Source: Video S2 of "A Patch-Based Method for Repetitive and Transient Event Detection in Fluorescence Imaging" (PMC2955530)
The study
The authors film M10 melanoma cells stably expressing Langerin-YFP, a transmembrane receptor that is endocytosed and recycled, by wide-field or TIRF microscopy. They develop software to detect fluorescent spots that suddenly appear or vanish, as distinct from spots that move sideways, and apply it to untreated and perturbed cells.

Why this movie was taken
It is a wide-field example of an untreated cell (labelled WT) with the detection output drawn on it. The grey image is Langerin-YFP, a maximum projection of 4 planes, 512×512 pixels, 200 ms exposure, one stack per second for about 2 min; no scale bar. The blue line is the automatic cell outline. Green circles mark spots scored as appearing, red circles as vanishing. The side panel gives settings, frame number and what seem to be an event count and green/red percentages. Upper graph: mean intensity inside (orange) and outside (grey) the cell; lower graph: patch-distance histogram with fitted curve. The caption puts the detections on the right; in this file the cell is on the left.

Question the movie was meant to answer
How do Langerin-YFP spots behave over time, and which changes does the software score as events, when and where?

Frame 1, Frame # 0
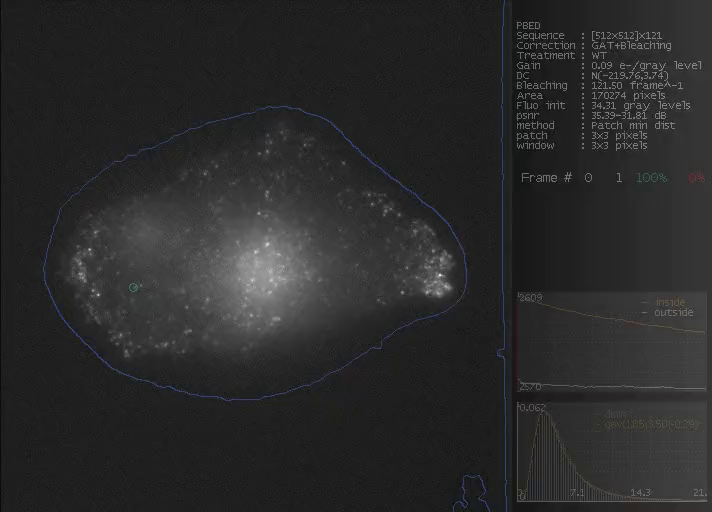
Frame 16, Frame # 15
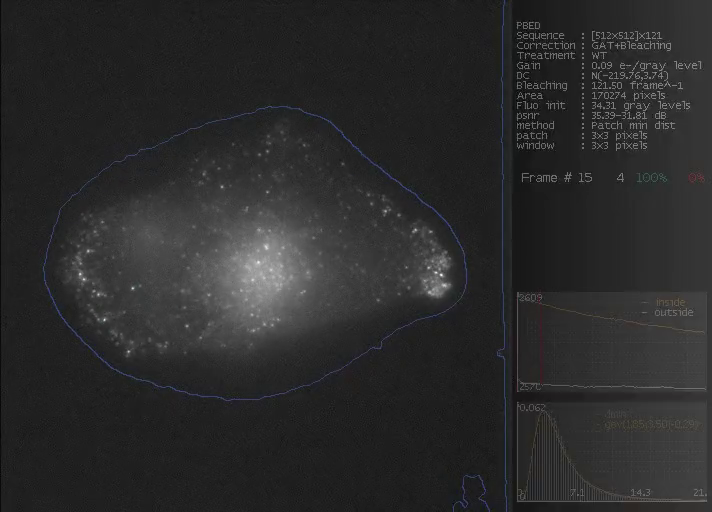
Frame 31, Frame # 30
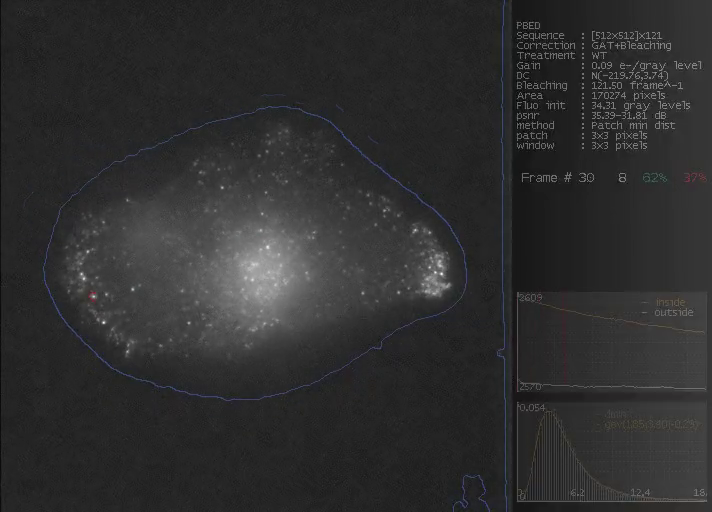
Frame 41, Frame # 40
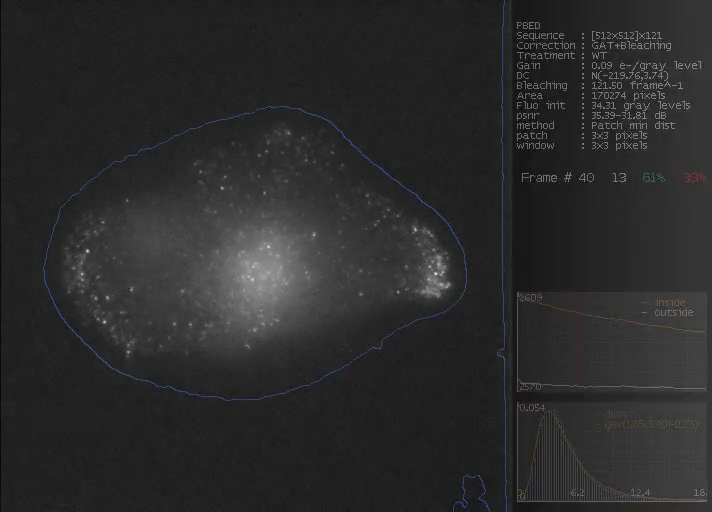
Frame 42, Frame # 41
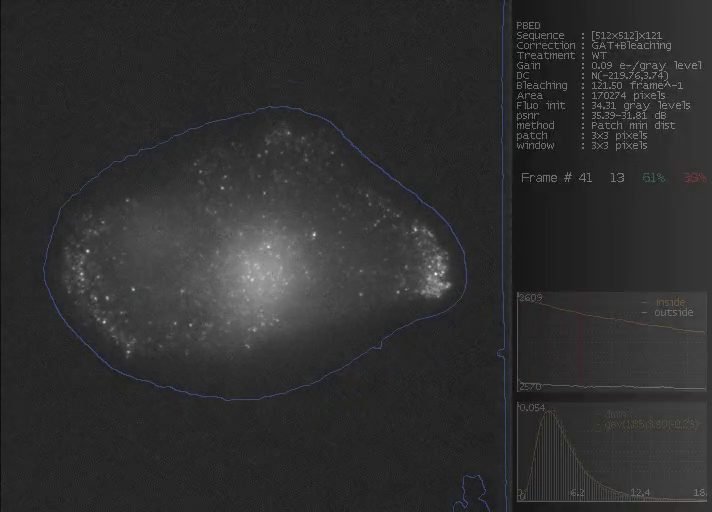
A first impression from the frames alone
Langerin crowd at the narrow end reshapes from a compact lump to a crescent, leaving a thin receptor-bearing extension. The notes call the layout constant, yet this pole changes slowly. The early frames show a rounded crowd. From about Frame 88 onward the crowd is a thinner crescent with spiky edges, its outer face about two spot-widths farther back and a thin line left toward the tip. The drawn outline stays where it was, so the software does not register this. A retracting rear leaving a retraction fibre loaded with surface Langerin is a guess. Receptor sorted into a tubule is another possibility. If true, scored events at this pole come from membrane that is itself moving.

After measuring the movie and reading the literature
Receptor-rich cell end pulls back around fixed point
Over two minutes, the cluster of receptor-carrying spots at the narrow end of this untreated cell pulls back by a few pixels around a tip that stays roughly in place, leaving a thin bright spike, and one pole of the other untreated wide-field cell behaves similarly.

The tests that would identify the structure cannot be run: there is no membrane, actin or adhesion label, and the planes are already merged. What follows is what the pixels show.

The narrow end of this untreated melanoma cell changes shape. In four row bands the outer face of its Langerin-YFP crowd retreats 3-7 px in two minutes, at three thresholds. The faint outermost tip stays within a pixel, and a blunt wedge is drawn into a narrow spike. The brighter part of that tip does recede, by 3-7 px at higher thresholds, so it thins or dims rather than simply standing still.

This is not whole-cell drift: the pole registers 2.15 px inward, the left pole and centre less than 1 px the other way. The contrast is not perfect. Some left-pole tiles move up to 1.5 px and tiles just inside the pole move about 1 px inward. The steady inner spots were followed only from mid-movie. Rising fine contrast means refocus or compression may make the late spikes look crisper.

The first description needs correcting. Movement is clear by frames 30-45, not only after 88, though some rows continue. The tip was there from frame 1. Thinning of the crowd is not shown.

A retreat with a retained finger repeats in 1 of 5 other movies. In Video S1, also untreated, one pole moves 8.25 px inward, one distal finger stays, and the gap beside it deepens 9-15 px; the upper finger itself retreats about 4 px. S1's other measured pole stays put. The cytochalasin D cell moves 2.75 px at one corner, as much as here, and the nocodazole cell no more than 1.4 px; neither shows spikes. No drug effect can be claimed. The TIRF movies were viewed, not measured.

The best reading, about 60%, is local retraction around a held point. Inward rearrangement of endosomes with an internal tubule remains possible. A retracting 'rear' goes too far, because no translocation was shown and the upper edge also moves in. Illumination as a trigger is untested.

The event-scoring concern is not borne out: motion near 0.06 px per second is small for the matching window, and 5 of 37 detected circles lie here, with 14 counted events missed.

The parts of the paper read, and Figure 1, do not report it; Figures 2-8 were not opened as images. The nearest paper, PMC4910015, already shows edge retraction leaving fibres. This is an ordinary case with another label.

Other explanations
1. Internal rearrangement with an internal tubule as the spike: about 25%. For: Langerin lies in a tubulovesicular recycling compartment; the cell signal extends beyond the crowd; the brighter tip signal recedes; a crowd spot moves sideways rather than inward. Against: the whole outer face moves, and concave gaps beside a held finger occur in 2 of 2 untreated cells. Not excluded.
2. Light-induced contraction as the cause of the main reading: untestable, no low-dose control. Four 200 ms exposures at 488 nm per second; blue light changes PC3 motility.
3. Focus change, tilt or drift as the whole cause: about 10%. For: fine-to-coarse contrast rises (left pole 0.67 to 0.82, centre 0.60 to 0.70, pole 0.60 to 0.71), inner motion is graded, and planes cannot be checked. Refocus or compression probably sharpens the late spikes. Against: one-sided 5-7 px retreat in the most affected bands with a faint tip that stays.
4. Display scaling and bleaching correction: about 5%. Background rises 31 to 55 grey levels and the paper's transform is non-linear; tip position depends on threshold. Against: four bands agree at three thresholds, and registration agrees.

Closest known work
Nearest: PMC4910015 (opened, passages): cell-edge retraction leaving retraction fibres in mitotic rounding, with caveolin-1 at their proximal ends. Same: edge retreats and fibres remain. Differs: mitosis, other proteins.
PMC9950420 (opened, passages): retraction fibres of migrating cells carry tetraspanins and form migrasomes. Same: membrane protein on such fibres. Differs: not Langerin; no migrasome is shown here.
PMC3618057 (opened, passages): Langerin is on the plasma membrane, is internalized, and enters tubular recycling networks. Fits either reading; passages returned do not mention edge retraction.
PMC8718804 (opened, passages): blue light alters PC3 motility; relevant to cause only.
PMC12227070 (abstract only): peripheral Rab25 vesicles promote actin protrusion; opposite edge movement.
Left as new: only that the label here is Langerin-YFP in M10 cells, if the spike is a retraction fibre.

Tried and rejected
Global drift as whole cause: other regions do not share the motion. Onset near frame 88: rejected. Drug dependence, suggested in my first version: withdrawn, because the cytochalasin D corner moves 2.75 px, more than the main pole's 2.15. Inner landmarks as a control for the early retreat: not valid, tracked only from frames 55 and 75. Crowd thinning by area: not shown. Edge at 25% in rows 222-244: unreliable. Left-pole edge: sparse puncta, jumps up to 10 px. First circle and outline detector failed; a check replaces it for circles and is incomplete. The tracker starting at (397,292) drifted about 7 px and I judged it off target, without an independent check.

